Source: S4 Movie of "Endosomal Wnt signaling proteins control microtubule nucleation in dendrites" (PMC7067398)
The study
The authors work on sensory neurons (mainly the class I dendritic arborization neuron ddaE) in the body wall of living Drosophila larvae. They use fluorescently tagged proteins, RNAi and mutants to ask how microtubules are organised in dendrites.

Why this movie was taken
It is one of a set pairing a microtubule plus-end marker with an endosome marker. The label reads Eb1-GFP Rab5-YFP; both are UAS transgenes expressed in the neuron, with no RNAi or injury mentioned. EB1-GFP marks growing microtubule plus ends, seen as moving spots (comets); Rab5-YFP marks early endosomes. Both appear in the same green channel, so they must be told apart by behaviour. The caption places the view at a dendrite branch point. Single panel; confocal, about one frame per second; the printed clock runs from 0 to 312 s. No scale bar is stated. Arrows added by the authors: red for an endosome, white for a microtubule plus end.

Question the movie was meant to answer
How do growing microtubule plus ends behave relative to Rab5-labelled endosomes in the dendrite?

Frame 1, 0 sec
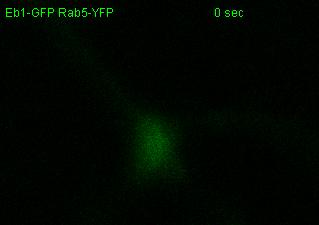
A class I sensory neuron in the larval body wall holds its dendrite open along microtubules, and the scene here is one branch point where the processes meet. In fly dendrites, other work shows that most microtubules point their plus ends toward the cell body, and because the centrosome is not the organiser in these neurons, new microtubules must be nucleated locally. EB1-GFP binds only the growing end, so a polymerising microtubule should appear as a small comet moving steadily along a branch. Rab5-YFP sits on early endosomes, which sort internalised membrane and often linger at branch points, so they should look like rounder, brighter spots that stay put or move in bursts. Tracking both asks whether growing ends pass endosomes, stop at them or start from them; repeated starts would suggest that endosomes carry nucleation machinery.

At time zero, the branch point holds a broad, roughly wedge-shaped pool of label, while the branches leaving it are barely visible. This pool probably mixes unbound EB1, cytosolic Rab5 and endosomes clustered in the wider junction, though a slightly defocused view would also blur them together. No separate endosome or comet can be identified yet, and one frame cannot show growth or its direction.

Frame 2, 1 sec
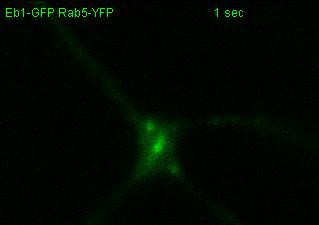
The branch point concentrates its labelled structures in the junction where four processes meet, and they can now be told apart because the neuron has come into focus. One branch is long and straight, a thin curved one lies next to it, another leaves diagonally opposite the curved one, and a fourth completes the junction. Three spots and all four branches sharpen together within a second. Fly dendrite microtubules typically grow at around 0.1 µm per second, so neither growth nor endosome delivery would produce that. The wedge-shaped pool in the first note was therefore largely defocus.

The brightest structure is elongated, lies in the middle of the junction and points along the line from the opposite branch to the curved one. It could be a cluster of Rab5 endosomes, one stretched endosome, or an endosome overlapping a growing end. Two smaller, rounder spots sit at the mouths of the long straight branch and the fourth branch and are probably single endosomes, though a comet could look the same in one frame. A faint streak in the curved branch may be an EB1 comet or just a stretch lying nearer the focal plane. Only movement over the coming seconds can separate these, so no contact between a plus end and an endosome can be claimed yet.

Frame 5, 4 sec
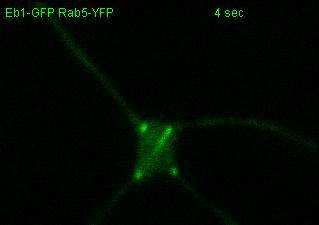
A probable early endosome and a probable growing microtubule end separate inside the junction, favouring the overlap reading of the bright central structure in the earlier note. The round spot behaves like motor-carried Rab5 cargo: it shifts, almost pauses, then jumps within one second to the mouth of the branch opposite the curved one, where no spot had been. The streak is comet-like, as EB1 should be on a growing end, with its bright front advancing toward the curved branch and its tail fading behind. At 2 s the two still form one line, endosome at the tail end. The front advances about five times more slowly than the spot's fastest step, fitting polymerisation beside motor transport.

The two part in opposite directions, so the plus end is not pulling this endosome along. Their early closeness could mean that the microtubule started at the endosome, but the streak was already long when it resolved, so its start was not seen. A stretched endosome splitting in two remains possible. The other two spots stay near the mouths of the long straight and fourth branches, like parked endosomes.

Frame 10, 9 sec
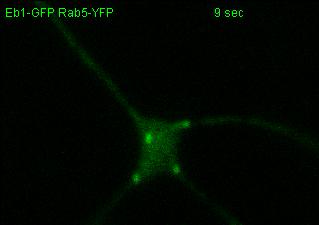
The microtubule keeps polymerising and turns out of the junction into the curved branch, its EB1-labelled front advancing in small, fairly even steps until about 9 s. As it bends along the branch, the tail across the junction fades, as expected when EB1 leaves older lattice. This makes a splitting endosome less likely. In other fly dendrite work, kinesin-2 at plus ends steers them along existing microtubules at branch points (PMC5940173), and that could be happening here.

The probable endosome that had parted from the comet now stays parked at the mouth of the opposite branch through 9 s. A different one, which had waited at the mouth of the long straight branch, jumps into the junction between 7 and 8 s and nearly stops. That step is about three times the comet's, fitting a short motor-driven run.

At 6 s a faint line briefly joins the comet's tail to the parked endosome at the opposite mouth, the same endosome it had parted from. That fits one microtubule reaching back to it, so a start there is plausible, but the start itself was not seen. This endosome and the one at the fourth branch barely move, so growth does not drag them along.

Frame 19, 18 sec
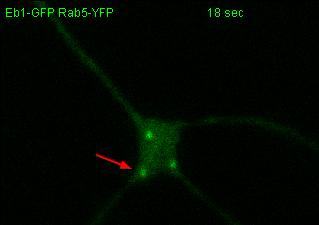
The early endosomes stay in the junction while the growing microtubule end stops in the mouth of the curved branch. The EB1 comet hardly advances after 9 s, dims over the next two seconds and cannot be found at 12 s, although the branch stays in focus. Growth has therefore probably stopped, since EB1 leaves an end within seconds of it ceasing to polymerise; shrinkage cannot be seen with this marker.

The three round spots outlast it, as membrane-bound Rab5 should. The one near the long straight branch slips part of the way back toward its mouth by 10 s, then nearly parks. The authors' red arrow now marks the spot at the opposite branch mouth as an endosome, and this is the same one that parted from the first comet. It moves inward in one step between 11 and 12 s, farther than the slight drift of its neighbour, then holds still, so a short motor run is likely. No new comet clearly starts at the arrowed endosome yet, so nucleation there remains untested.

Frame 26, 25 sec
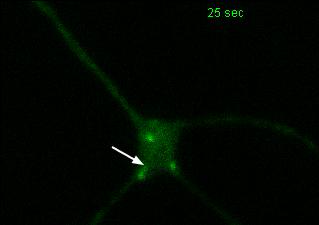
A microtubule plus end probably begins growing from the early endosome that the authors had marked. That endosome stays parked at its branch mouth as a compact round spot until about 23 s and looks slightly drawn out at 24 s. By 25 s a short, dimmer extension reaches from it into the junction, where the authors' white arrow identifies a plus end. No comet was seen coming up the branch behind the endosome, which favours a start here over a passing end. Such a start would fit local nucleation, with γ-tubulin complexes held at the endosome seeding a new microtubule, or regrowth of an existing microtubule whose end lay there.

The extension is still very short, so a membrane tubule pulled from the endosome is possible until it detaches and advances steadily. The neighbouring endosome hardly moves and the third only creeps inward, and neither shows a similar outgrowth.

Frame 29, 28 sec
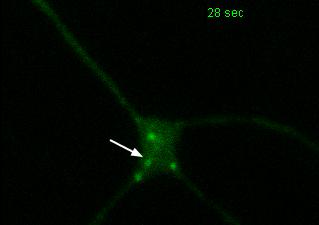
The probable new microtubule end pulls clear of the parked early endosome and grows into the junction. From 25 to 27 s the two remain joined as a short bar that lengthens little. By 28 s they are two spots with a dim gap, as expected if EB1 stays on the growing tip and leaves the older lattice behind it. The leading spot is dimmer than the endosome, and the authors' arrow follows it as the plus end.

Much of the separation comes in the last second, and roughly half of it is the endosome slipping back into its branch. The other two endosomes hardly move, so tissue shift is unlikely. Motors may have pulled the endosome, or a tether to the microtubule may have released. The detachment supports a start at the endosome, but a Rab5 tubule breaking in two could also part this way. Steady advance of the front spot from here would favour polymerisation.

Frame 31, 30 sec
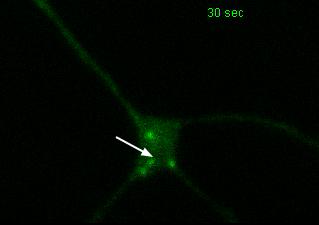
The putative new microtubule keeps growing and bends across the junction toward the neighbouring branch, while the early endosome behind it reverses and comes back inward. The other two endosomes drift slightly together. Measured against them, the EB1-marked tip still moves toward the neighbouring endosome by 30 s, most of it in the last second. Its forward progress favours polymerisation over a Rab5 tubule breaking off, although two seconds is too short to call it steady.

The endosome recovers much of its earlier slip, mainly between 29 and 30 s, so its gap to the tip narrows instead of widening. That makes the tether release suggested in the last note less likely. Motors of opposite polarity could be moving the endosome back and forth, or it may still be held to the new microtubule, which could itself be sliding. Because the two partly move together in the last second, not all of the tip's advance need be growth.

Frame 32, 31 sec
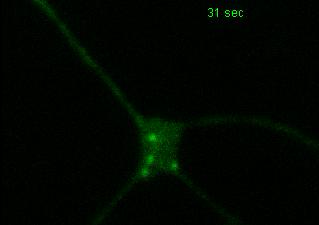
The putative new microtubule end swings away from the neighbouring branch and points toward the endosome near the long straight branch, while its suspected source endosome stays put. The two endosomes away from the tip shift together by about the same amount, and the source endosome nearly follows them, so this common drift is probably tissue movement. Measured against it, only the EB1-marked tip really moves.

The gap behind the tip widens by roughly a fifth, which supports growth and weakens the idea that the microtubule and endosome were moving together. Most of the tip's step is sideways, though, and is large beside the distance gained since 25 s, so polymerisation alone is unlikely to explain it. A short microtubule held near the endosome may be pivoting, or motors may be pulling its tip onto another track. The turn toward the neighbouring branch in the last note was therefore not a lasting course.

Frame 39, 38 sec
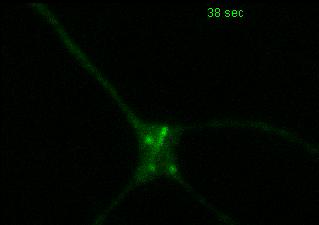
The new microtubule now grows across the whole junction as a clear EB1 comet, confirming polymerisation. Measured against the other endosomes, its front advances on average at a comet-like pace, though unevenly from second to second. The gap to its source endosome more than doubles while a long, fading tail forms behind. All three endosomes remain, so a Rab5 tubule breaking away is now unlikely.

The tip meets or closely passes the endosome near the long straight branch at about 34 s. By 36 s it has cleared it, without a lasting stop or dragging it along. It then heads toward the mouth of the curved branch, the exit the first comet took, perhaps guided by the same microtubule track.

The source endosome leaves its branch mouth between 34 and 36 s, moving inward while the tail still reaches it, then slips a little way back and nearly parks. Motors may have carried it along the new microtubule, or it stayed tethered for a while. A start at this endosome remains the best reading, but nucleation and regrowth of an old end would look alike.

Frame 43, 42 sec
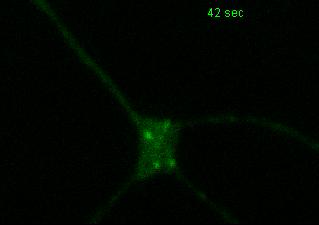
The growing microtubule end slows almost to a stall where the curved branch leaves the junction, and its EB1 comet weakens. All three endosomes shift the same way, so most of the tip's apparent movement is tissue drift. Measured against the endosome near the long straight branch, the tip gains only a little and edges sideways toward the curved branch without entering it. Between 38 and 41 s the comet narrows and its tail fades; by 42 s only a dim short spot remains. Slower polymerisation should shorten a comet this way, perhaps because the tip has met the membrane and not found a track around the bend. The diffuse label also changes, so a focus shift may contribute, and shrinkage cannot be claimed.

The source endosome keeps creeping toward its neighbour, closing about a quarter of their gap, although the tail no longer visibly reaches it. That suggests motors or another track rather than pulling by this growing end. No second comet clearly leaves it.

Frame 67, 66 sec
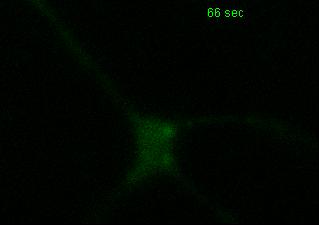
The microtubule end creeps around the bend into the curved branch and then regains speed, while two early endosomes make motor-like runs. The EB1 spot holds in the junction corner through 47 s, edges along the branch mouth at about a third of the usual comet pace from 50 to 58 s, then advances at the usual pace to 61 s and fades. The dimming at 42 s therefore marked slow growth at the bend rather than its end. A dim spot just short of its last position at 64–65 s may be the paused end.

Between 55 and 57 s the endosome near the long straight branch runs to mid-junction, while the suspected source endosome runs back to the mouth of the opposite branch and parks. Their steps are several times the comet's, fitting motors. The first returns by 62 s, then crosses the whole junction to the corner by the curved branch between 64 and 65 s, just before focus fails. The endosome at the fourth branch barely moves, so the pair was not being drawn together.

A fainter spot in the fourth branch creeps outward far too slowly for a comet and persists, so it may be another endosome. No new comet clearly starts at any endosome.

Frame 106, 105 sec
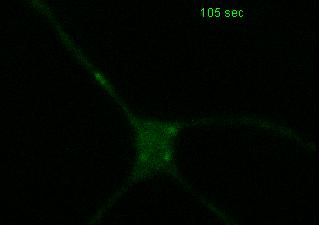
Microtubules grow out of the junction into two branches in succession, while three early endosomes stay behind. A new plus end starts in the open junction: a compact spot appears at 69 s where the previous two in-focus seconds showed none, then stretches into an EB1 comet by 71 s, crosses to the long straight branch and grows along it until about 87 s. No endosome is visible at its starting point, though one out of focus could be there. Its tail points toward the endosome by the fourth branch.

In the curved branch, the dim spot left near the mouth brightens at 70 s and grows outward, fitting resumed growth or a new start. A second end trails it and takes over at 77–78 s; it advances evenly to 92 s, slows, and fades by about 103 s. A second comet also leads in the long straight branch, bright from 95 s and still advancing at 105 s. Because only one branch should lead to the cell body, at least one outgoing plus end must point away from it.

The endosome at the opposite branch mouth steps inward by 69 s and jumps farther in at 76–77 s; the one near the curved branch shifts inward and back. Neither follows a comet.

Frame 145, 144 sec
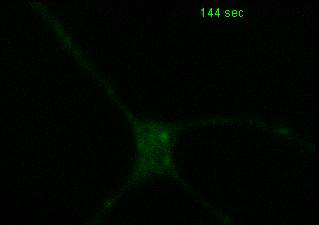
An early endosome leaves the junction and parks in a branch, while microtubules grow outward elsewhere. The round spot reaches the opposite branch mouth by about 109 s, slips back, then leaves at 114 s and travels out until about 123 s, where it stops. Its pace is close to a comet's, but it stays round and visible for some 20 s afterwards, whereas EB1 would soon leave a stalled end, and no spot remains where it started. Slow motor transport with later anchoring fits best.

In the curved branch, a comet appears at 112 s almost where the earlier one faded, and grows outward to 122 s; a spot then stays near its end. Rescue of the stopped microtubule or a new start would both fit.

In the long straight branch, the comet slows and dims at about 120 s. From 128 s a bright spot sits a little farther out, and after 138 s it resolves into an end moving outward and a spot that stays behind. A plus end may have started at an endosome there, or the stalled microtubule may have resumed growth beside it.

The endosome near the curved branch and its neighbour stay parked, and neither clearly launches a comet.

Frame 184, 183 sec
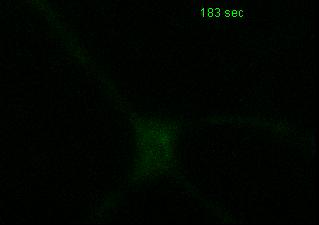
A microtubule grows right around the junction, from near the curved branch to the mouth of the opposite branch, passing its endosomes without a lasting stop. The bright EB1 comet is a streak between the curved-branch mouth and the nearby endosome from 148 s. It crosses to the far side by 157 s, bends along that edge by 164 s and reaches the opposite branch mouth at 170 s, at a fairly even pace. There it stops advancing and fades by 175 s while the endosomes are still in focus, so growth probably ended without entering the branch. Its curved course suggests guidance by the membrane or by existing microtubules. Entry from the curved branch fits the streak best, but no incoming comet was seen there, so a start at or near the endosome remains possible.

That endosome moves toward its neighbour by 157 s, then partly back, rather than following the comet. The endosome parked in the opposite branch stays put through 170 s. The outer spot in the curved branch also holds its place, making it more likely an endosome than resumed growth.

In the long straight branch, the outward comet speeds up from 148 s and leaves view by about 157 s. The spot it left behind creeps slowly inward through 183 s, too slowly and for too long to be a comet, so it is probably an endosome.

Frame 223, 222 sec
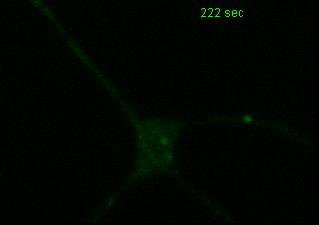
The early endosomes largely stay parked while a bright spot, probably a new plus end, appears in the middle of the curved branch. In the opposite branch, the spot that had left the junction keeps its place whenever focus allows. A stalled end would have lost EB1 by now, so this supports an anchored endosome.

In the junction, the endosome near the curved branch barely moves. Its neighbour stays beside it, sometimes dim, and their spacing changes only a little, so neither is a growing end. The faint spot in the long straight branch keeps creeping inward, more slowly than before, as a transported endosome might.

The curved-branch spot is absent at 220 s, with the branch in focus, and is already bright at 221 s. Nothing is seen approaching it from either side, and a run from the junction or visible branch end would need many times the comet pace. A microtubule starting to grow there, by nucleation or by rescue of an old end, fits best. The spot lies near where outward growth had stopped and restarted about 100 s earlier. It is still compact and has hardly moved by 222 s, so a fast-moving endosome is not excluded. No growth clearly starts at a visible endosome.

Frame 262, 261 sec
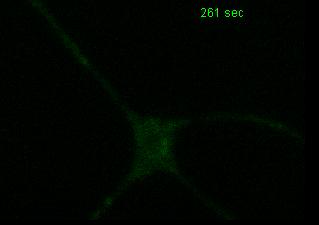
A microtubule grows inward along the curved branch and reaches the junction, confirming that the bright spot there is an EB1 comet. It moves toward the junction from 223 s, is drawn out with its tail on the outer side at 235 s, and reaches the mouth around 248 s. Its even pace, close to that of the outward comets, fits polymerisation rather than motor bursts.

This branch sent plus ends outward earlier, so microtubules of both orientations probably share it, as local nucleation could produce.

After a blur, a short streak lies in the junction corner at 254 s, consistent with the same tip. It gains only a little ground inward by 257 s and fades by 261 s, so growth there slowed or stopped. The elongated patch nearby lies where the two endosomes were; they have drawn closer together, and the tip stays just beyond them, so no encounter can be claimed. The endosome in the opposite branch remains parked, supporting anchorage. No growth clearly starts at an endosome.

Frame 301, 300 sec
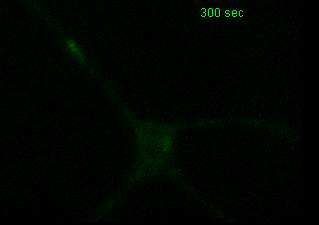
A microtubule end crosses the junction from the corner by the curved branch and grows out along the long straight branch next to it. A sharp EB1 spot appears in that corner at 265 s, closer to the curved-branch mouth than the tip that had faded there. It stretches into a comet by 268 s, enters the long branch by 278 s and advances at a fairly even pace through 300 s, its tail trailing toward the junction. Because it begins behind the earlier tip, with no comet seen coming in along the curved branch, a new start or rescue in the corner fits better than simple continuation.

The turn fits steering along existing microtubules, perhaps by kinesin-2. The tip moves about half as fast before the turn, as might happen while it lacks a straight track.

The endosome patch across the junction stays nearly in place, and the comet passes without visible contact, so plus ends can cross here without engaging endosomes. In the long branch, it grows past the position of the slow inward-creeping spot without pausing. The parked endosome in the opposite branch is still there at 280 s, then fades with that branch, probably as focus shifts.

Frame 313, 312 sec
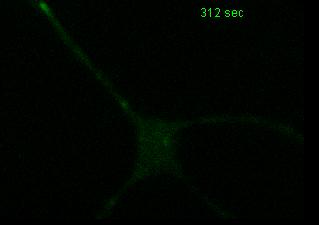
The microtubule grows far out along the long straight branch, its EB1-marked front still leading a fading tail at 312 s. Even after allowing for slight tissue drift, it keeps the outward course seen earlier, but its growth is uneven: it slows between about 306 and 310 s, then advances again, consistent with a brief drop in polymerisation.

An early endosome probably leaves the junction behind it. The elongated patch of paired endosomes loses a spot, which appears in the corner by the long branch at 303 s, jumps into the branch mouth within one second at 304–305 s, then slows and parks from 308 s. Its largest step is several times the comet's pace, and it stays compact and bright while still, so motor transport fits better than a stalled plus end, although four seconds of rest is short.

The remaining endosome in the junction and the one in the opposite branch hold their places as they sharpen again, confirming that the latter's fading was a focus effect and supporting anchorage. Across the movie, plus ends often pass or miss endosomes without lasting engagement. The growth beginning at about 25 s remains the best case for a start at an endosome, but this view cannot distinguish nucleation from regrowth.

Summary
This sensory neuron keeps early endosomes in a dendrite branch point while microtubules repeatedly grow through it. EB1 marks only growing ends, so they appear as comets with fading tails, while Rab5 endosomes stay compact, park for long periods and sometimes jump several times faster than a comet. By 4 s a comet and an endosome had parted; the comet entered the curved branch and stopped by about 11 s. At about 25 s a plus end emerged beside that same endosome, separated by 28 s, crossed the junction by 38 s and crept into the curved branch by 61 s. Comets then grew outward along the curved branch (70–101 and 112–122 s) and the long straight branch (from 74, 95 and 138 s), around the junction (148–170 s), inward along the curved branch (221–248 s) and outward along the long straight branch (265–312 s). One endosome parked in the opposite branch from about 123 s, and another probably moved into the long straight branch at 303–308 s. Growing ends turned between branches, probably along existing microtubules, while motors probably moved endosomes. Focus losses hide some starts and ends.

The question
The movie answers partly. Growing plus ends sometimes start at an endosome and otherwise mostly ignore them: the comet at 34–36 s met or closely passed an endosome without lasting arrest or dragging it, and the 148–170 s comet passed others. The best start is the arrowed one, joined to its endosome at 25 s and a clear comet by 38 s, with no comet arriving from behind. The same endosome lay at the tail of the first comet, so it may have launched two. A weaker case is a plus end leaving a parked spot in the long straight branch at 138–142 s. Other ends began with no endosome visible, in mid-junction at 69 s and mid-branch at 221 s. Later work from this field reports that new plus ends in this neuron concentrate at branch points and can emerge from Rab5 endosomes (PMC11703082). Here regrowth of an existing end would look like nucleation, the markers share a channel, and neither nucleation proteins nor the microtubule shaft is labelled.

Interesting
1. The curved branch probably contains microtubules of both orientations: comets left along it repeatedly before 122 s, and one came inward at 221–248 s, starting near where outward growth had stopped and restarted. The long straight branch carried only outward comets, so it may lead to the cell body, since over 90% of fly dendrite microtubules point plus ends that way (PMC5940173). I am sure of the directions; mapping the cell body and counting comets with and without γ-tubulin would test the cause.

2. The suspected source endosome slipped back, then moved inward (28–36 s) as its microtubule grew. Motors may have used the new track, or a tether may have linked them. The movement is clear, the cause is not; two-colour imaging with microtubule severing or motor knockdown could separate them.

3. The endosome that travelled into the opposite branch stayed at one place from about 123 s to the end, suggesting anchorage, perhaps as a future nucleation site. I am fairly sure it is one endosome. Separately coloured Rab5 and γ-tubulin, imaged in fast z-stacks, would test identity and nucleation.

